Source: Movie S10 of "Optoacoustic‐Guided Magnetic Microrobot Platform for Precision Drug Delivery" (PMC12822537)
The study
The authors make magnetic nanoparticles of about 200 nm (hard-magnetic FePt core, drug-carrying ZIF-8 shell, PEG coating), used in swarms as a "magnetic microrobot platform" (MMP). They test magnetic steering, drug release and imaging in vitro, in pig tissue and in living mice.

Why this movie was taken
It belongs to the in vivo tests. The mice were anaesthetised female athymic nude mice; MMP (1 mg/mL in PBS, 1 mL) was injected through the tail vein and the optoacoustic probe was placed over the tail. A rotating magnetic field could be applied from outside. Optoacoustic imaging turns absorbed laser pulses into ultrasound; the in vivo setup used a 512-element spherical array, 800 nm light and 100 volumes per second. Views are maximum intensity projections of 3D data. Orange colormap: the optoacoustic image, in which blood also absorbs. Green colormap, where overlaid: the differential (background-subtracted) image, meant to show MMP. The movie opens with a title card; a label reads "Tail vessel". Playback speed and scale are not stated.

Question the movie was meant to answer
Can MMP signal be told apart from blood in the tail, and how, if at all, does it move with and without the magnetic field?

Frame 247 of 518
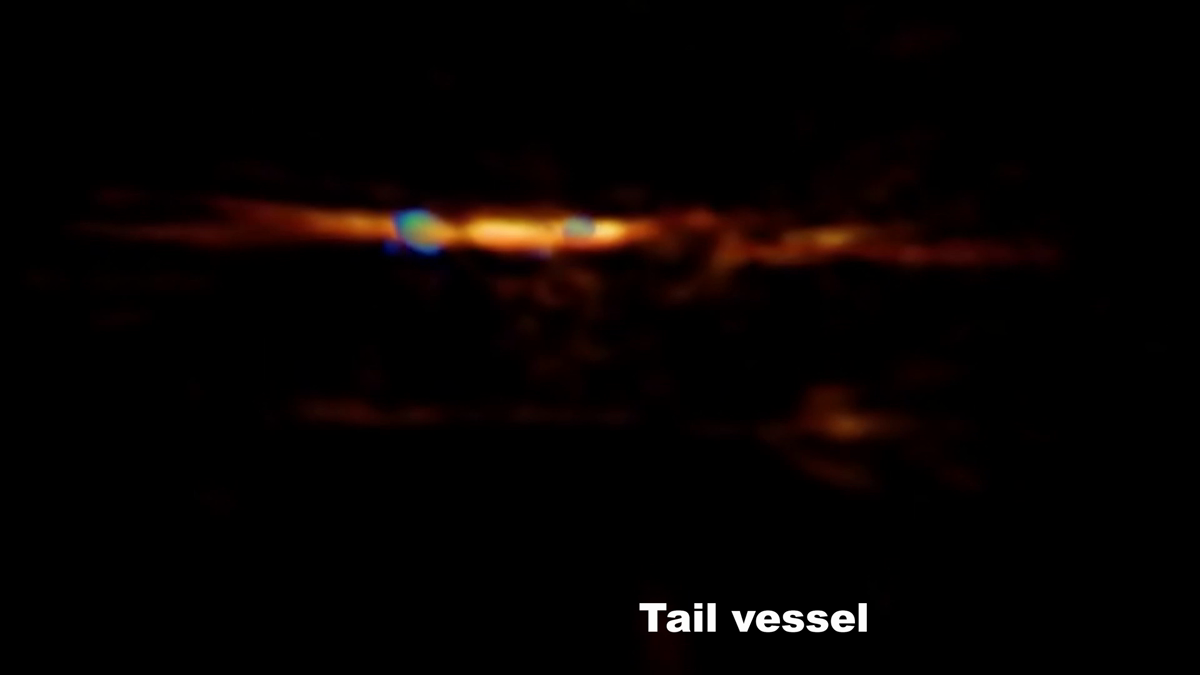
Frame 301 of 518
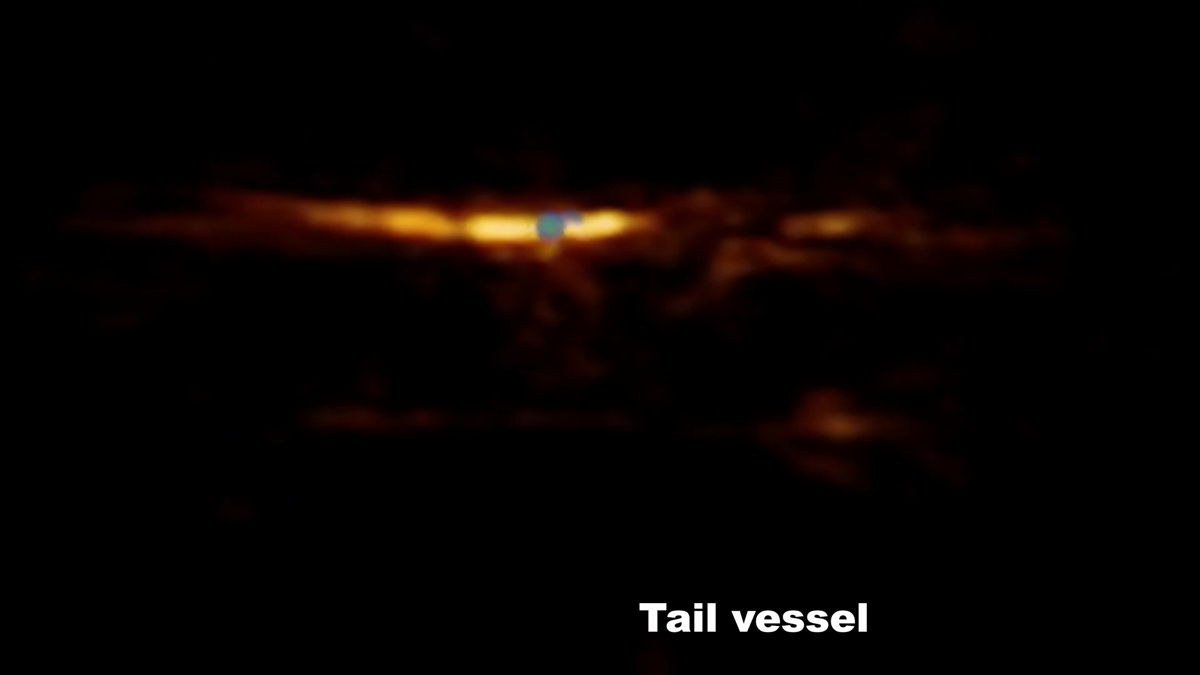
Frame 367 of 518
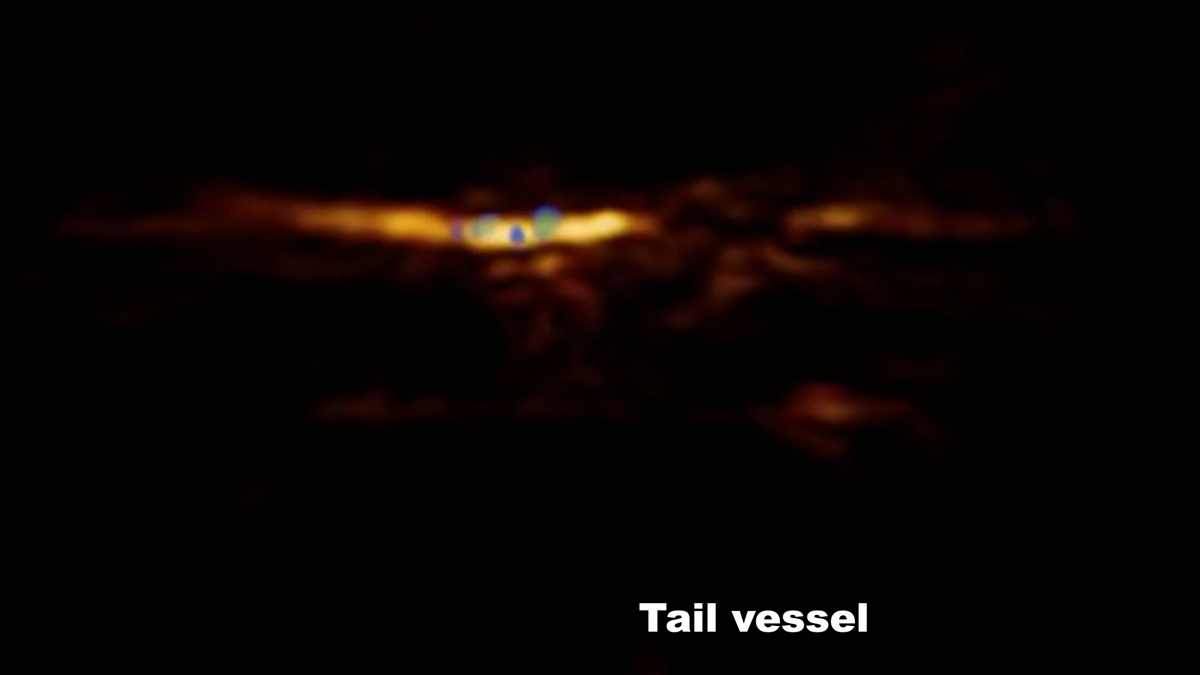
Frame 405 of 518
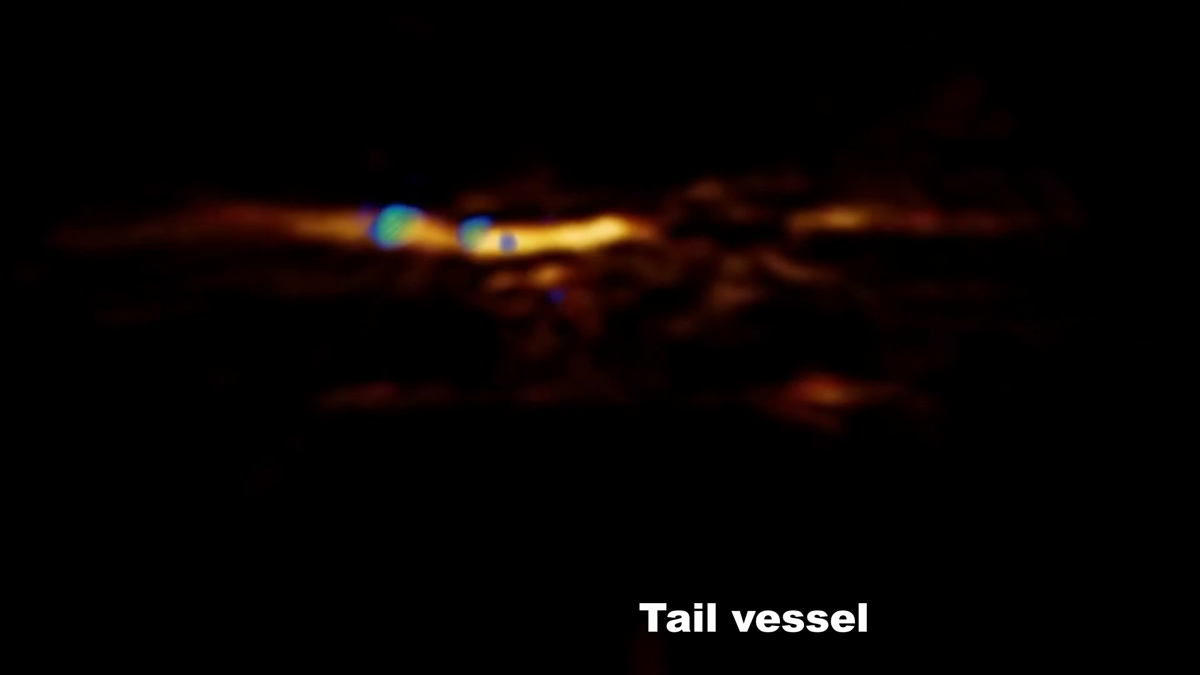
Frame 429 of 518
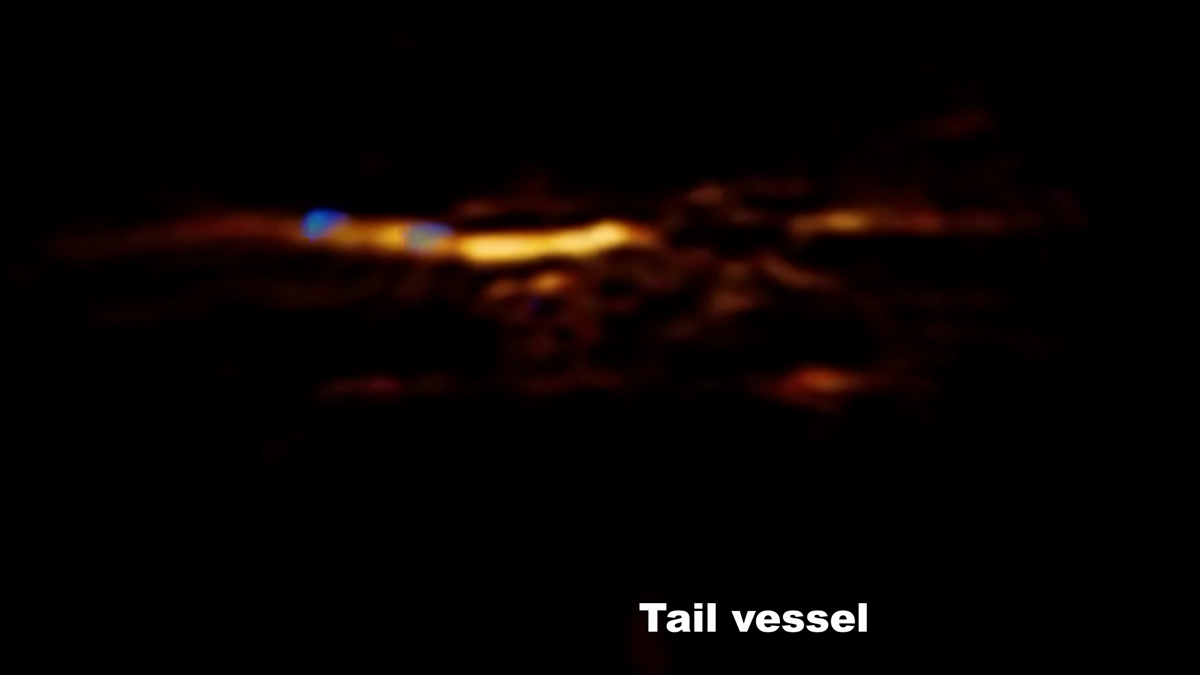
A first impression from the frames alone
The two directions may follow different lanes, so they could be two overlapping vessels. Seen: outward clusters run on the lower flank or middle of the blood column (145 to 207, 266 to 295), while return clusters often sit on its opposite, upper edge (340 to 367, 399). Opposite travel is never seen at the same time, and no cluster is followed through a turn. Established: the mouse tail carries an artery and veins side by side with opposite flow, and a maximum intensity projection can lay them over each other. Particles injected into a tail vein first travel toward the body and can come back through the artery. Inference: an overlapping artery and vein, or opposite sides of one lumen, could give both directions without any cluster swimming upstream. The view turns between the legs, which could cause some or all of the offset.

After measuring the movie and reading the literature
Two apparent lanes need not be two vessels
In this one movie, particle clusters tend to sit on opposite edges of a mouse tail vessel when they travel in opposite directions, but the shift is smaller than the imaging resolution and the view turns by about 130 degrees meanwhile, so one off-centre track fits as well as two lanes and two overlapping vessels are not shown.

The first reader saw particle clusters ride the lower flank of a tail vessel one way and its upper edge on return, and asked whether these are two overlapping vessels with opposite flow. That matters because the paper uses this movie to say particles move against blood under a rotating magnet.

What cannot be tested comes first. There are no 3D coordinates, oxygenation or Doppler here, and only one movie shows both directions. The cause is therefore inferred.

The edge preference is mostly there: 2 of 3 outward tracks lie mainly below the column's centre and 4 of 4 return tracks above it; the leading outward cluster breaks the rule. The directions never appear together and no cluster is seen turning.

The view turns by about 129 degrees, with the two legs in different parts of that turn. One track slightly in front of or behind the column's centre would swing from edge to edge. One rotating lane fits as well as two (rms 3.61 and 3.54 px), and slightly better than a fixed step with direction (3.71). The decisive comparison is weaker. Within a leg, at the same place, 16 of 22 comparisons shift as rotation predicts, but that is 5 of 5 from one outward pair and only 11 of 17 on return; only 4 of 7 tracks slope as predicted. So I give this explanation about even odds.

Two vessels in the main column are less likely. The shift, about 11 px or 0.06 mm at the figure's scale, is below the stated 100 um resolution. In the clean segment the fitted lanes differ by about 4 px, not distinguishable from zero, while an injected 19 px lane is found. The mouse caudal artery is 0.22 mm wide and runs with a vein, so their centres should be about 37 px apart. The column shows no such split, though a much dimmer partner would be missed.

Some results favour real lanes. At x 260-360 a direction step fits better than rotation and the lanes differ by about 11 px; at x 420-500 a step survives. The first region is where the column forks and outward clusters emerge on the lower side, so different branches are possible, but the centre line is poor there.

The blank gap with abrupt return suggests two joined clips, an inference that fits Fig. 6B's two magnet settings.

The offset is therefore partly confirmed. It does not show two vessels, nor does it prove upstream swimming.

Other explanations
(a) Artery and companion vein overlapping in the main column, ~0.1. For: the mouse caudal artery runs with a vein; similar speeds; vessel identity not given. Against: artery outer diameter 0.22 mm, so adjacent centres should lie ~0.2 mm (~37 px) apart, while fitted lanes differ by <~9 px (95th percentile, x 260-480 and 340-440); column FWHM at x>=340 stays ~16-35 px through ~129 deg, where equal tubes 20 px apart would give ~39 px (simulation). A partner at 0.3 of the brightness would escape the width test. All of this rests on the Fig. 6B scale. 
(b) Two sides of one lumen, up to ~9 px (0.05 mm) apart, ~0.2: not excluded; below resolution. 
(c) Different branches at the left fork (x<330), ~0.15: two strands are seen there in early views, and outward clusters emerge on the fork's lower side; the measured lane difference there excludes zero in one axis, but the centre line is least reliable there (MAD ~1 px against ~0.3). 
(d) Return leg is the outward leg reversed in time, <0.05: best mirror correlation 0.40, and train spacing differs. 
(e) Noise or colour blending: does not explain the sign (blank-frame peak 13 units against 73-217 in sampled frames with blobs), but blurs positions at x>480.

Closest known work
Nearest: the source paper PMC12822537 (opened), which claims magnetically reversed motion in the tail vessel; the same clusters, without lanes. PMC13308621 (opened at passages): magnetic labelled red cells in mouse ear, SVD-filtered optoacoustics; a magnet slows, aggregates and redirects cells to a branch; no reversal or lane comparison in those passages. PMC12691905 (opened at passages): magnetic Janus particles steered under MSOT, femoral vein flow quoted as 16 mm/s; no tail lanes in those passages. PMC9021413 (opened at passages): caudal artery 0.22 +/- 0.03 mm with companion vein; anatomy only. PMC10042322 (search abstract only): swarm moving upstream. Left as new: only a caution that the movie does not by itself separate one lane from two below ~0.05 mm.

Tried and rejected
Import and memory failures. A simple colour mask gave false overlay in the saturated column; replaced by local temporal-median subtraction after straightening. Rotation rates from single landmarks disagreed (0.23 vs 0.44 deg/frame); a joint fit gave 0.33. Time-mirror test negative. A pale patch near x 570 in frames 310-328 looked like a stalled cluster, but from frame 316 it is the standing column. My first draft put the projection explanation at 0.7; the per-track and matched-x check lowered it to 0.5. No absolute speed given: playback rate unknown.

